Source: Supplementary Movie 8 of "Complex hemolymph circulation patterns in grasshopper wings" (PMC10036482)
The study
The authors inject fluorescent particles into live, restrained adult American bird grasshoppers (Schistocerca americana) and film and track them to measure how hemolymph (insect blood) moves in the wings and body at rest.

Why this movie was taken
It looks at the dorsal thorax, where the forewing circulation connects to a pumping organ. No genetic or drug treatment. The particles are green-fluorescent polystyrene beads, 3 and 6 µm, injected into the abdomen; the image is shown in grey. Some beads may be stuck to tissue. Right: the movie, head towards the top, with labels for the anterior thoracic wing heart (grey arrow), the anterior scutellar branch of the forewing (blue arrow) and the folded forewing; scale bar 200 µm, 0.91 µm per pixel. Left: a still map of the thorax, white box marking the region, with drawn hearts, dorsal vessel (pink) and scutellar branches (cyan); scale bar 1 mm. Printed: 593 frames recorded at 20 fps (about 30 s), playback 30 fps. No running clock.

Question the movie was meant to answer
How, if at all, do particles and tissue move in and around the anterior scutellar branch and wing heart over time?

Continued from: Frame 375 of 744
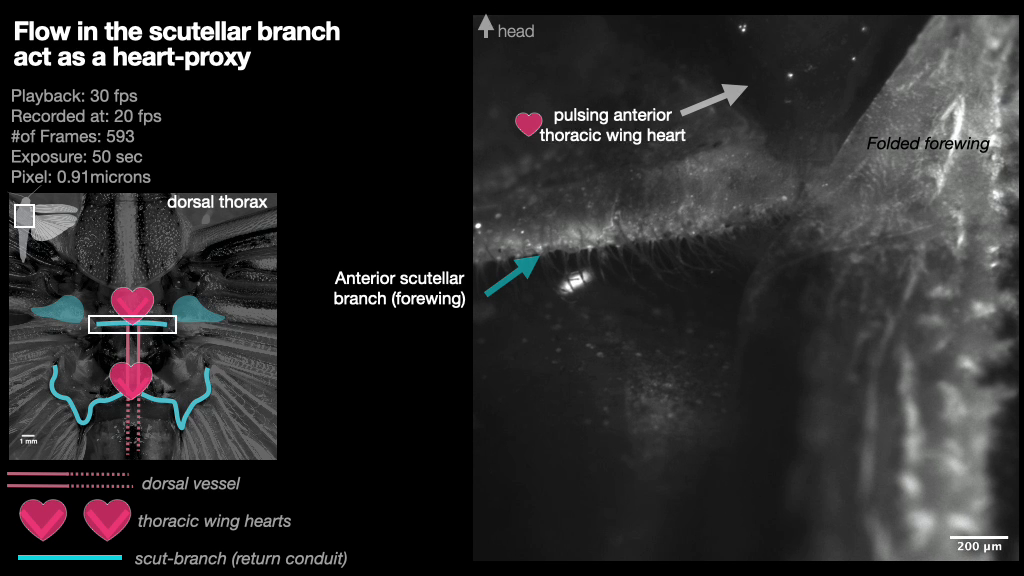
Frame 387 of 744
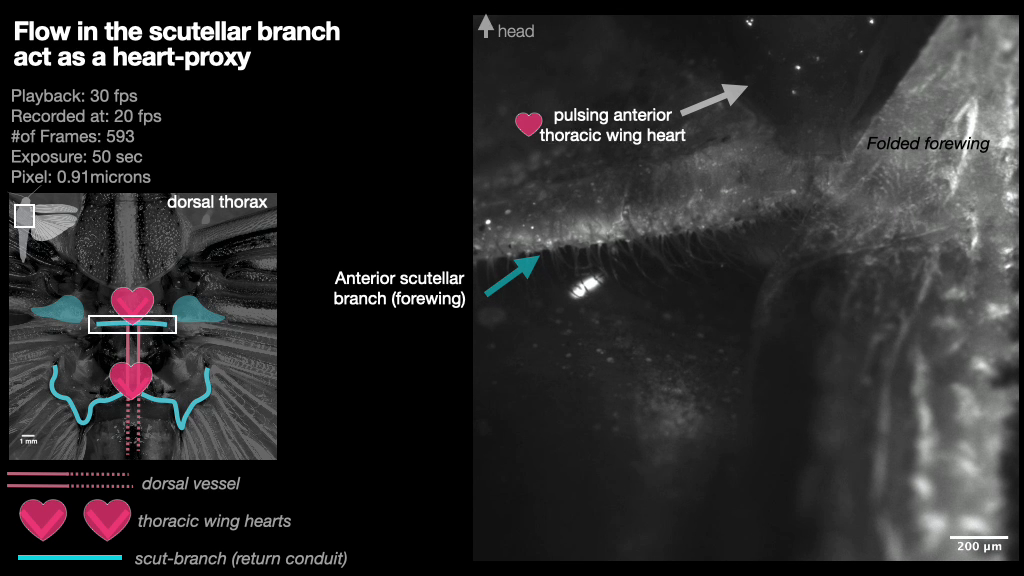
The thorax and forewing swing outward again, about 4.7 s after the last outward stroke began. The heart spots and ridge shift roughly 30 to 40 µm toward the forewing side and the wing veins about 50 µm, over 0.6 s and fastest in the first half. The heart spots also move headward by about 30 µm while cuticle spots behind the ridge move tailward by almost 20 µm, so the plates spread as they did in every previous stroke.

This fifth opening phase, again after a long rest, supports an active movement within a repeating motor programme. Ventilatory pumping remains likely, though no abdomen is in view. If the pattern holds, an inward snap should follow directly.

The wing heart beats within the swing, close to 1.4 s after its last beat: the heart spots gain their extra headward jump and the faint points near them light up. As the swing ends, about 0.35 s after the beat, a single bright fleck flashes in the wing-side half of the branch. That is the delay at which an earlier dart passed, but one sighting gives neither direction nor speed.

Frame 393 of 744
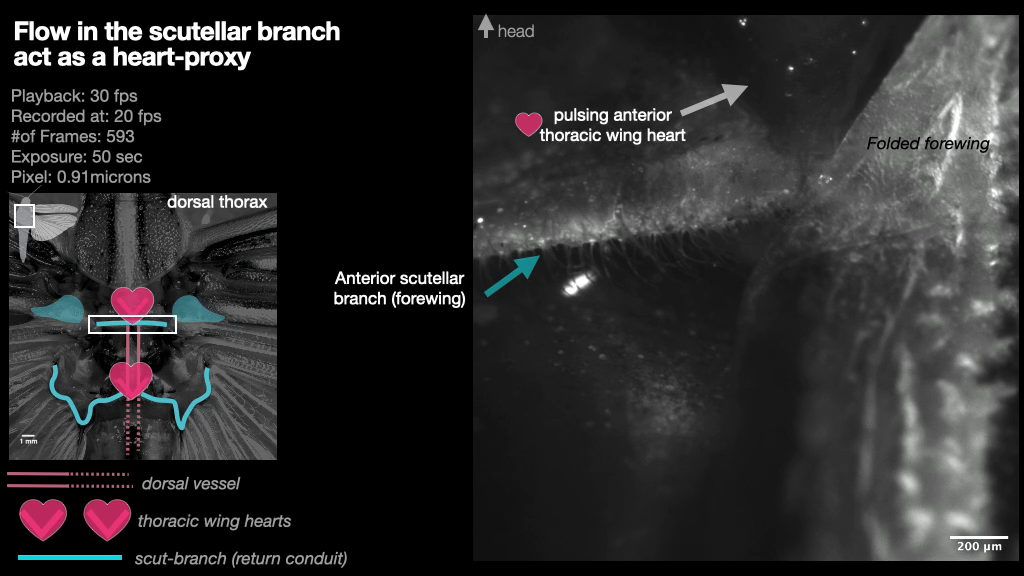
The predicted inward snap follows directly, the fifth so far and about 4.6 s after the fourth. Within 0.3 s the wing veins travel about 48 µm toward the body, around half of that in the first tenth of a second. The heart spots and ridge shift about 25 µm the same way, more gradually. The wing leads again, with the thorax following.

An outward swing followed at once by an inward snap has now been seen in all five strokes, supporting a paired motor command rather than passive recoil. Ventilatory pumping remains the likeliest context, though this view cannot confirm it.

The points at the forewing margin return with the stroke while hairs and cuticle spots sharpen, so fixed marks lifted into focus explain them best. The heart spots are relaxing from their last beat and the next is not yet due. The fleck in the branch has gone and no bead outruns the tissue, so flow is not resolved here.

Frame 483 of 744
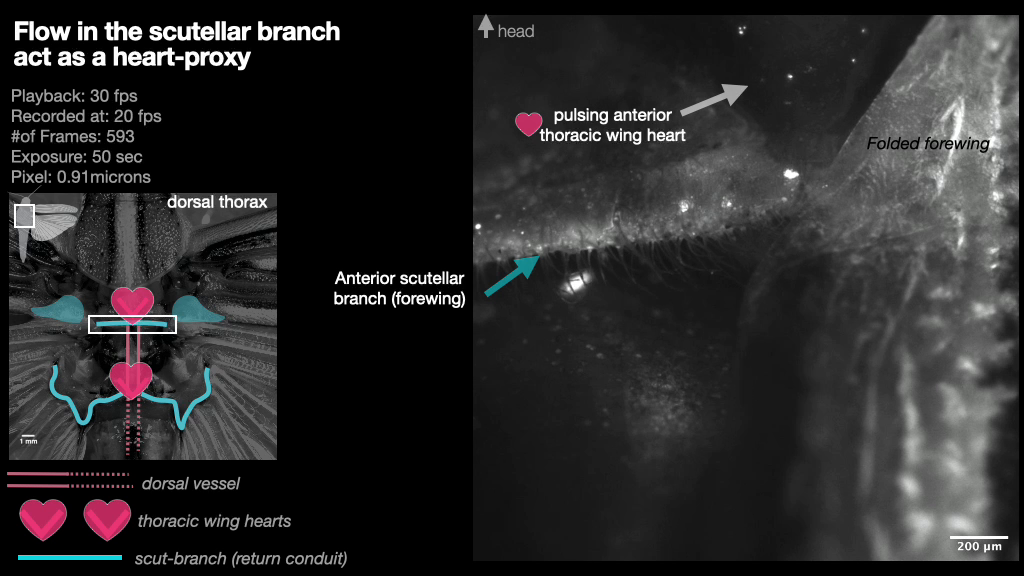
The wing heart's beat and the hemolymph surge in the scutellar branch are now seen together while the body rests. After the fifth snap the heart spots settle tailward by nearly 30 µm, then ridge and wing stay still. The heart beats three times, about 1.4 s apart. After the second beat a small bead group enters far from the forewing and creeps wingward at about 0.35 mm per second for most of a second.

At the third beat that group vanishes, and within 0.1 to 0.2 s a much larger cluster bursts in. Its front covers some 800 µm in about 0.2 s, 3 to 5 mm per second at its fastest. By half a second after the beat it has slowed to about 0.35 mm per second, its brightest clump nearing the branch's wing-side end.

Creep, burst and renewed creep within one heart cycle, in still tissue, are strong evidence that the heart paces this flow without help from a body stroke. No bead turns back, so the column slows between beats rather than oscillating. The labelled heart lies just headward of this end, so the beads may be travelling toward it, as a return conduit requires.

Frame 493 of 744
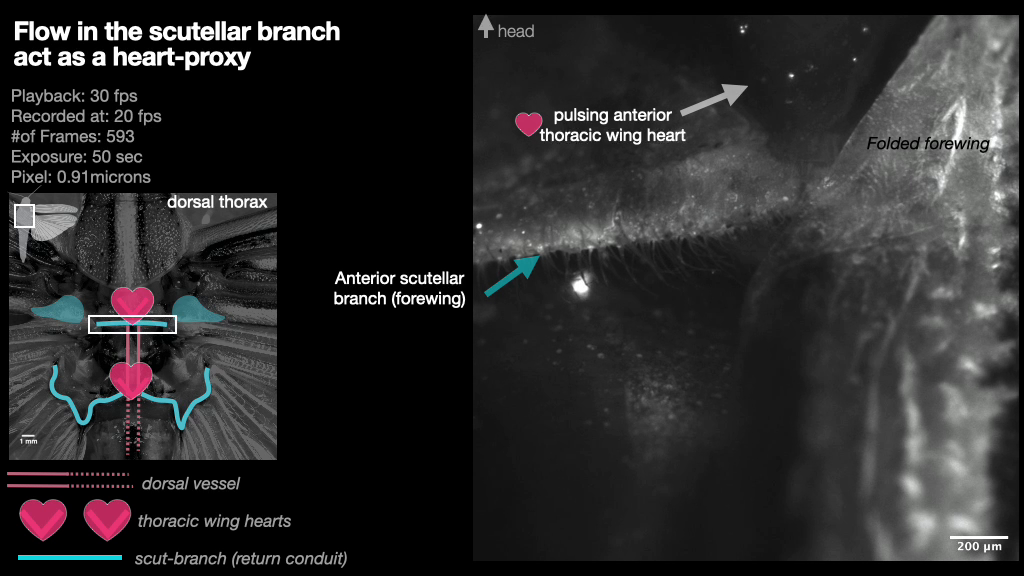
Hemolymph creeps along the scutellar branch in the pause between two heartbeats. The brightest clump leaves the branch's wing-side end, crosses to the forewing margin over about 0.3 s and spreads there into a loose speckle. It can be followed step by step, so this speckle is loose beads rather than fixed spots. Behind it, trailing clusters move wingward at about 0.3 to 0.4 mm per second while fading into faint rings, probably as they sink out of focus.

This half second falls in the second half of the heart cycle, and the heart spots make no new jump until it ends. The ridge and its fixed point stay in place, so the slow movement is flow. The pace matches the creep seen before the surge, so low, still-forward flow between beats seems typical of this branch.

The wing begins to edge outward and the clump behind the ridge changes outline at the end, so the next heartbeat and perhaps the next body stroke are starting. None of the beads turns headward within view; where they go beyond the forewing margin is hidden.

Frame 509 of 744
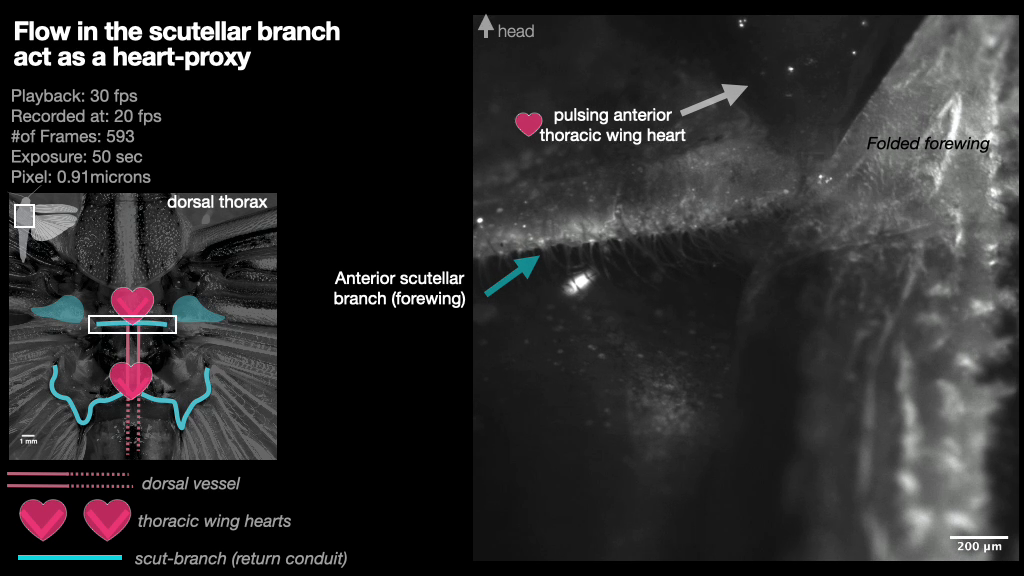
The thorax and forewing run through their outward swing and inward snap a sixth time, and the wing heart beats as the swing starts. The wing veins swing outward by about 40 µm, most of it in the first 0.2 to 0.3 s, hold briefly, then snap roughly 50 µm back toward the body within about 0.2 s. The heart spots and ridge follow by about 25 to 30 µm each way, and the heart spots ride headward by more than 20 µm and stay there.

The snap comes about 5.8 s after the last, against 4.6 s before. Heartbeats have stayed close to 1.4 s apart throughout, so the body stroke is not locked to the heart but runs on its own looser clock, which suits resting ventilation.

The bead speckle at the forewing margin is lost as the swing begins. Bright points appear there again with the snap, in the shape seen on earlier strokes, so these are probably the fixed spots. No bead run is visible in the branch, so neither the beat nor the stroke can be matched to flow this time.

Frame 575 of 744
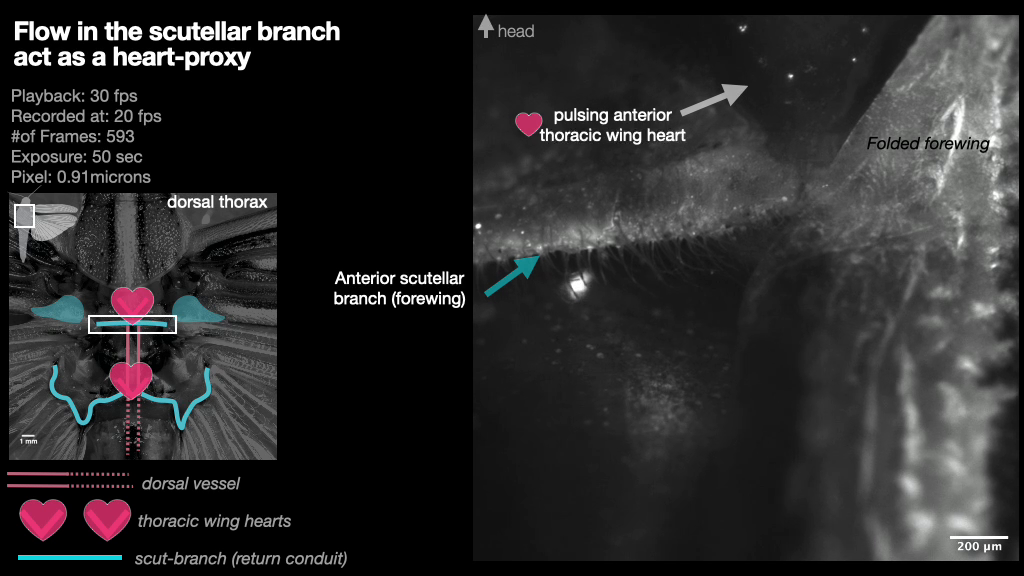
The wing heart beats on through the thorax's usual quiet pause. The heart spots jump headward twice by about 8 µm, some 1.4 s apart, lighting the faint points near them, and the clump behind the ridge rocks slightly before each jump. Its changes of outline belong to this beat and not to the body's settling.

After the sixth snap the heart spots and the head side of the ridge settle tailward by roughly 25 µm as a slow creep. The wing hardly moves sideways, so the plates again close from the head side while the wing stays in. Passive elastic return probably drives this slow phase. The points at the forewing margin fade as settling begins, which keeps fixed spots changing focus the better explanation.

Hemolymph brings no new bead group into the branch: the points along it keep their places with the tissue through both beats. Because the heart is beating as before, an unlabelled column is probably still moving in pulses, and tracer is simply absent.

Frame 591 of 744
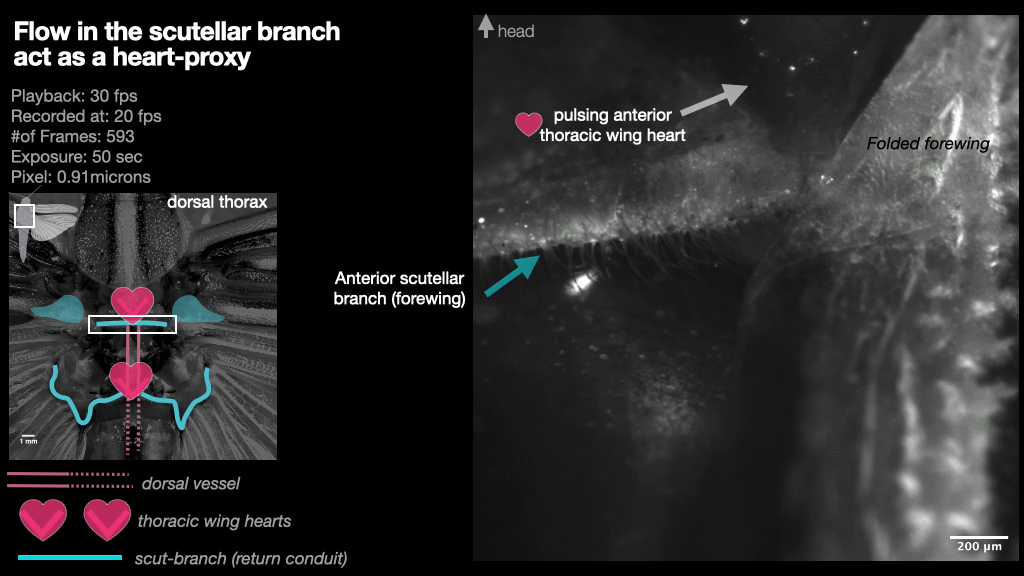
The thorax and forewing run a seventh outward-inward stroke, about 4.1 s after the last snap. From rest, the wing veins swing outward by about 40 µm over 0.6 s, then return by the same amount in about 0.2 s, half of it in the first tenth of a second. The slow swing and fast return match earlier strokes, so the force and speed of the snap look much the same from cycle to cycle.

The heart spots ride headward by about 25 µm and stay there, while cuticle spots behind the ridge move tailward by about 10 µm and come back. The plates therefore spread from the head side, as at each previous stroke, and ventilatory pumping remains the likeliest driver.

The wing heart beats just as the swing begins, on its usual spacing: the heart spots make their extra jump relative to the ridge and the clump rocks. The points at the forewing margin brighten with the stroke, further favouring fixed spots coming into focus. No bead runs along the branch, so neither stroke nor beat pushes visible tracer through it here.

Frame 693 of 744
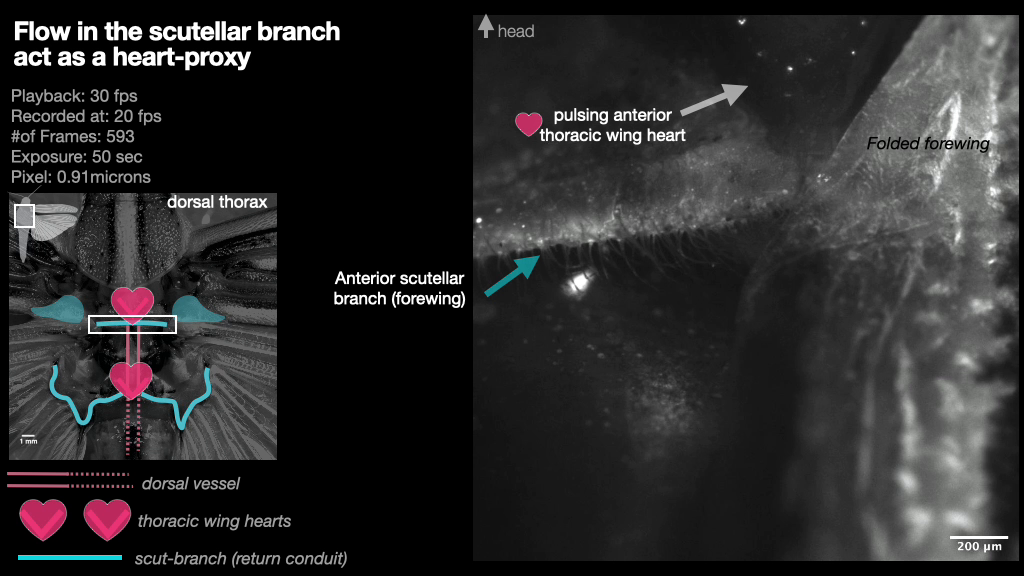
The thorax and forewing complete the last part of their seventh inward stroke in the first instant, and after that nothing in the animal moves. The heart spots stop in the raised position they take up after a stroke and do not settle tailward, the clump behind the ridge stops rocking, and no heartbeat comes although more than three would have been due.

A beat that never missed through seven body strokes would not stop together with every slow drift of the tissue. The recording holds 593 images, and motion ends at that count, so the last image is being held on screen. This stretch therefore says nothing about a resting heart, a missed ventilatory stroke or halted flow in the branch. The last real state is a thorax just after its inward snap, with the heart beating at about 0.7 per second.

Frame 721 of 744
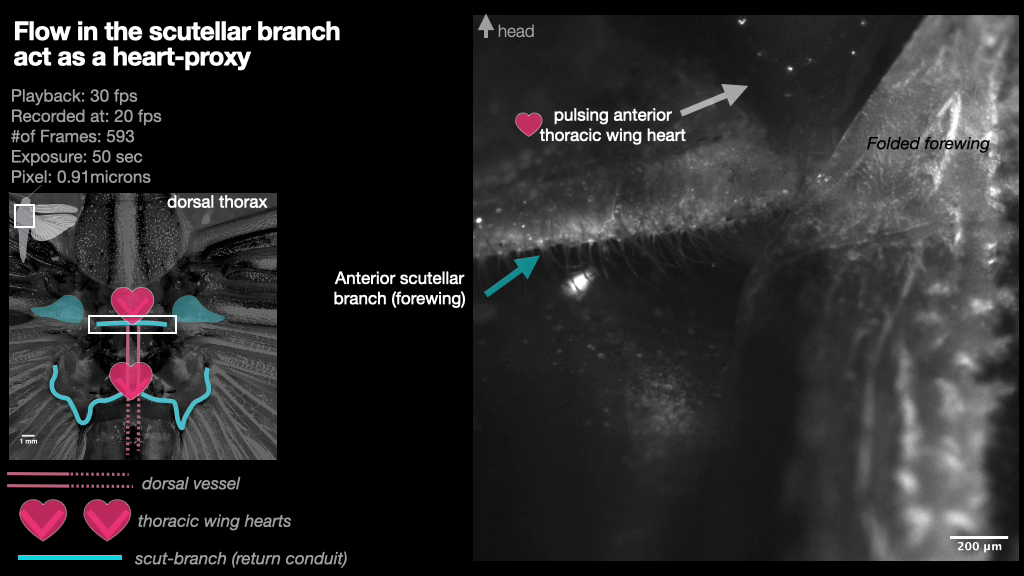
The thorax, forewing, heart spots and scutellar branch show no change at all, because the last recorded image is still held on screen. A live animal would show at least the heart's small jump every 1.4 s and some slow settling after the stroke. The stillness therefore cannot be read as stopped hemolymph flow or a resting heart.

The live recording supports rapid wingward bead runs through the branch, repeated outward-inward thoracic strokes, and a separate, steady wing-heart beat. The fastest runs came just after a beat or during an outward stroke.

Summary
In the grasshopper, hemolymph leaves the forewing veins and returns through the thorax, where wing hearts are thought to draw it toward the dorsal vessel. The movie shows 593 live images at 20 per second (29.6 s); everything after frame 593 is the last image held.

The labelled wing heart beats throughout. Spots beside it jump headward by about 8 µm relative to the ridge 21 times, every 1.4 s (0.71 Hz), while ridge and wing hardly respond. This is slightly slower than the 0.8-1.0 Hz reported for this species' abdominal heart (PMC2672055).

Hemolymph carried loose beads wingward through the scutellar branch, creeping at about 0.2-0.4 mm per second and darting at about 3-5 mm per second. Runs were seen in frames 1-17, 105-129, 143-157, 183-187, 289-309 and 445-493.

The thorax and forewing also made seven outward-inward strokes, with snaps near frames 49, 137, 207, 299, 391, 507 and 589, 3.5-5.8 s apart. Ventilatory pumping is the likeliest driver.

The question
The movie answers it largely. Beads move through the branch independently of tissue, always toward the folded forewing, in pulses. Outside the outward strokes, all five clear darts (frames 17, 105-107, 155, 185-187, 469-473) came within about 0.4 s of a heartbeat, and the slow creeps filled the later part of the cycle. This supports the title's claim that branch flow is a proxy for the heart. Two accelerations (frames 123-129 and 289-293) came with an outward stroke, around or just before the beat, so body movement probably adds to the flow. Many beats carried no beads, so they test nothing.

Tissue moves in two ways: small, regular beats confined to the heart spots and the clump behind the ridge, and larger strokes of about 25-40 µm in the body and 40-55 µm in the wing.

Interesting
First, two rhythms coexist: a steady heartbeat and a slower, looser two-phase stroke, not locked to each other. I am confident of both, only moderately of the ventilatory cause. Filming abdomen and spiracles together with muscle recordings, or changing carbon dioxide, would test it.

Second, beads run toward the folded forewing, which seems backward for a return conduit. The labelled heart lies at that end, and the field is too narrow to hold both a midline heart and the wing hinge comfortably, so the folded wing probably overlies the thorax and the beads probably head toward the midline. The direction is secure; the anatomy is not. Mapping the channel by micro-CT would settle it.

Third, the clump behind the ridge rocks about 0.2 s before the heart spots jump. A contraction travelling headward along the dorsal vessel could explain that, but this is a guess. Faster filming of vessel and heart together, with more beads and temporary heart arrest, would show the order and separate the heart's pumping from the body's.

